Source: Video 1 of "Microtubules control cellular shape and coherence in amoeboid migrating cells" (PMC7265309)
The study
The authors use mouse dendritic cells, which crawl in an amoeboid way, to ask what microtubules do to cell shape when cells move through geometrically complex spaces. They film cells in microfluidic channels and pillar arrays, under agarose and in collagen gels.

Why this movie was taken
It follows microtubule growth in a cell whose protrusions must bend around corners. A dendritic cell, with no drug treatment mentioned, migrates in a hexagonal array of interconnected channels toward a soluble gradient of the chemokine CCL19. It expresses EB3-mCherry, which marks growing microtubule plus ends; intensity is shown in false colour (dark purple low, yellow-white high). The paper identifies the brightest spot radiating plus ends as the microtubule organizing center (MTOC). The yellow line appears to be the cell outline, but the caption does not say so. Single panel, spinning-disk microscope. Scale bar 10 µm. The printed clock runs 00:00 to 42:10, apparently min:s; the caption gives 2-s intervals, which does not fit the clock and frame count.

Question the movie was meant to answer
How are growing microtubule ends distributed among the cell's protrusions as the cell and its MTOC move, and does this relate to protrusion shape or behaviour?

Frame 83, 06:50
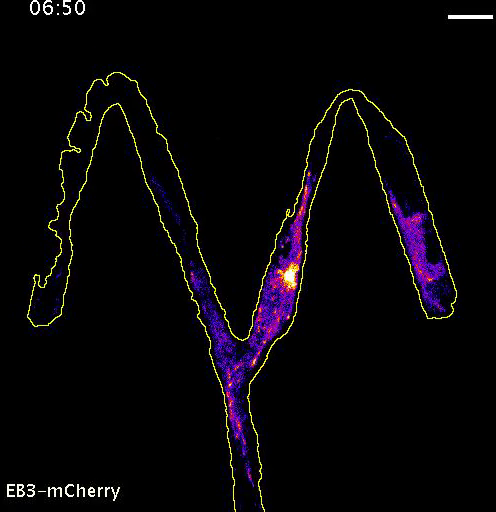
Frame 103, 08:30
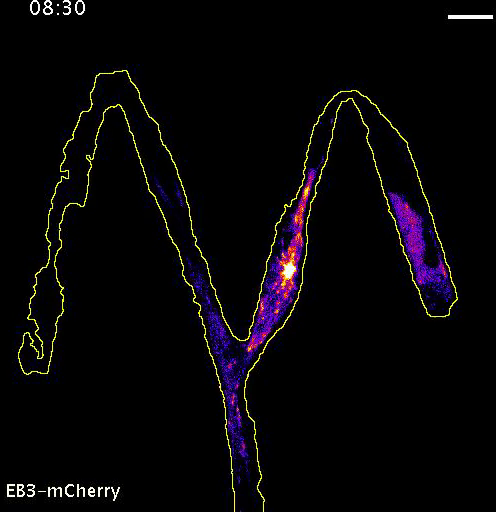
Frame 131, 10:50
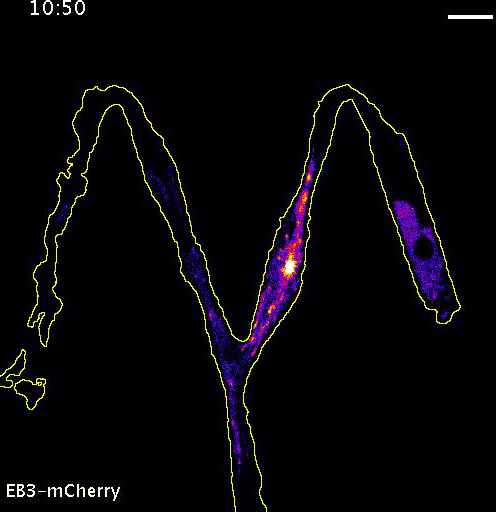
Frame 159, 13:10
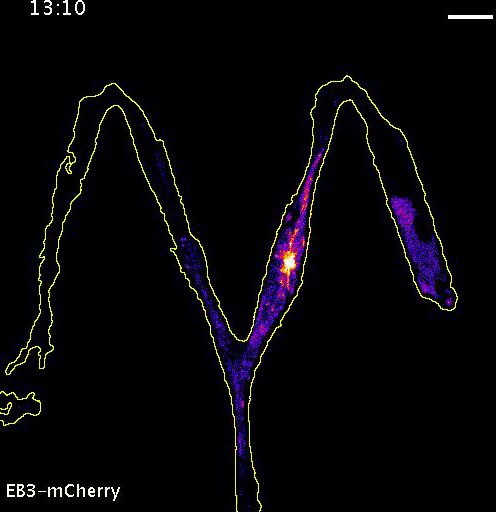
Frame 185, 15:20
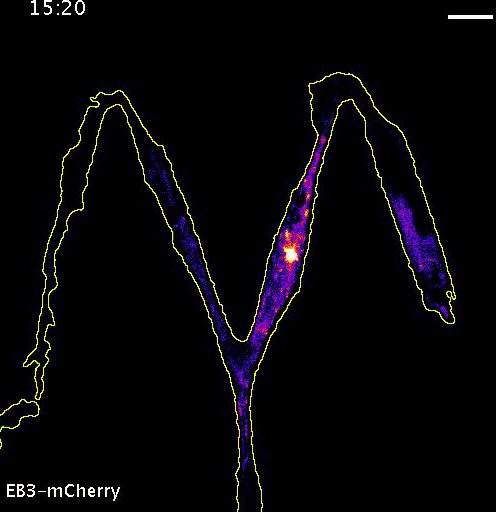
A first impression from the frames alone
Comets disappear from a compartment that still holds visible EB3, minutes before the branch withdraws strongly. Seen: until about 05:10 this branch has EB3 files along both walls and a few distinct comets. From about 06:50-08:30 the EB3 becomes a smooth patch with few comets, while branch length barely changes. Sustained withdrawal starts only around 19:10-22:00. Known: EB3 binds growing ends, so diffuse EB3 without comets suggests fewer growing ends rather than missing reporter. Inference: this is the one place where loss of growth can be separated from loss of signal, and the order (growth stops, then the branch retracts) is what a microtubule-loss-to-contraction model predicts. The long lag could instead mean a slow or indirect link, or no link. This adds a time order to the summary's conclusion that comet scarcity accompanies both outcomes.

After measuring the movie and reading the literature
Growing microtubule ends thin out; retraction order unclear
In one branch of one crawling immune cell, growing microtubule ends became scarcer over about ten minutes instead of disappearing at once, and because the branch had already been shortening before that, the movie cannot show that lost growth causes withdrawal.

The causal step cannot be tested here: there is one branch of one cell, one display-scaled plane, no tubulin or contractility label, and no other movie opened that repeats the situation.

The reader proposed that growing ends vanish from the branch at about 07-08 min while EB3 remains, and that strong withdrawal follows minutes later. Part of this is seen. The two EB3 strips beside the walls empty between about 5 and 6.5 min and leave a smooth distal patch. Comet streaks cross the near-corner stretch before about frame 60 and rarely after.

The stated timing is wrong. At frames 81-100 the branch has 6-7 spots per frame, as many as before; the count then slides to about 3 by frame 131-160 and near 1 after frame 200. Outward movement is still detected up to frame 200. The ends thin out and do not vanish at once.

Diffuse EB3 also fades, so fewer visible comets need not mean fewer growing ends. Dimming the early frames explains part of the fall. What remains is 15-33% before 16.5 min and 25-48% later, depending on how noise is modelled; a first version of this test showed no clear excess until 17 min. The onset is therefore uncertain. Nor is the fall special to this branch: all three peripheral regions measured lose spots, while the main body loses about 12% at 17-19 min. Two of those regions are tiny.

The order is mixed. Comet loss does begin before the 19-22 min withdrawal. But the tip was already retreating at 1.24 µm/min in the first 5 min, when comets were plentiful, and it re-extended at 13-15.5 min when they were few. In V7, the one front retraction inspected keeps visible comets. A lag to one chosen withdrawal is not evidence of cause.

MTOC departure is a natural explanation for strip loss, but is inferred. The strips stay full for about 2 min after most of its travel, and later thinning occurs while it moves slightly back toward the corner. An EB3-free body between the strips, or a focus change, could contribute.

The source paper already states for this movie that protrusions become less populated with growing tips as the MTOC advances, and counts a gradual loss in Y-channel loser arms in 7 cells. Its causal evidence comes from local photostatin. What is left is a modest, single-branch caution: comet number and branch length do not follow a simple one-way sequence. Many branches in raw z-stacks are needed.

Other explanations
1. Growth loss causes the later withdrawal: about 20% for this event, untested. For: comet density is below even the dimmed expectation at 9-16.5 min, ahead of the 19-22 min withdrawal. Against: shortening at 0-5 min came first; the tip re-extended at 13-15.5 min with few comets; comets seen during the V7 retraction.
2. Dimming or bleaching alone: about 10%. It explains part of the fall; excess loss remains under both noise models, but noise handling changes its onset and size.
3. Focus or thickness: about 15%. The paper says channel cells are too thick to trace all microtubules in z. Against: patch edge sharpness does not fall steadily (0.219, 0.218, 0.241, 0.303, 0.208).
4. An EB3-free body, possibly the nucleus, squeezes out the strips: about 15% for strip loss. An elongated dark region lies between them; no nuclear label.
The alternatives can overlap, so the figures do not add to 100%.

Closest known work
PMC7265309 (opened), nearest: reports the gradual loss of growing ends in this same cell. Left as new: only the branch counts, the tip trace and the finding that shortening also preceded comet loss, n = 1.
PMC12709440 (opened): model in which growing tips signal expansion and shrinking tips contraction; simulation, cites the source; no measured lag.
PMC9917429 (abstract opening only): optogenetic EB1 inactivation in growth cones; different cell, imposed loss.
PMC5893312 (abstract opening only): EB1 and dynein in branched protrusions in 3D cancer-cell migration; different cells.

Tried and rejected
Automatic comet linking against shuffled frames: weak excess (17 vs 8.0 in frames 1-30; 15 vs 12.7 in 61-90), so not used for counting. My first conclusion that dimming explains most of the fall until 16.5 min depends on how noise is treated and is weakened by a check. My first conclusion that the fall is specific to this branch is withdrawn: left arm and lower front fall too. A contrast index gave an earlier but uneven fall: 3.03, 1.94, 1.31, 1.99, 1.29, 0.84, 0.46 per 2.5 min from 5 min.

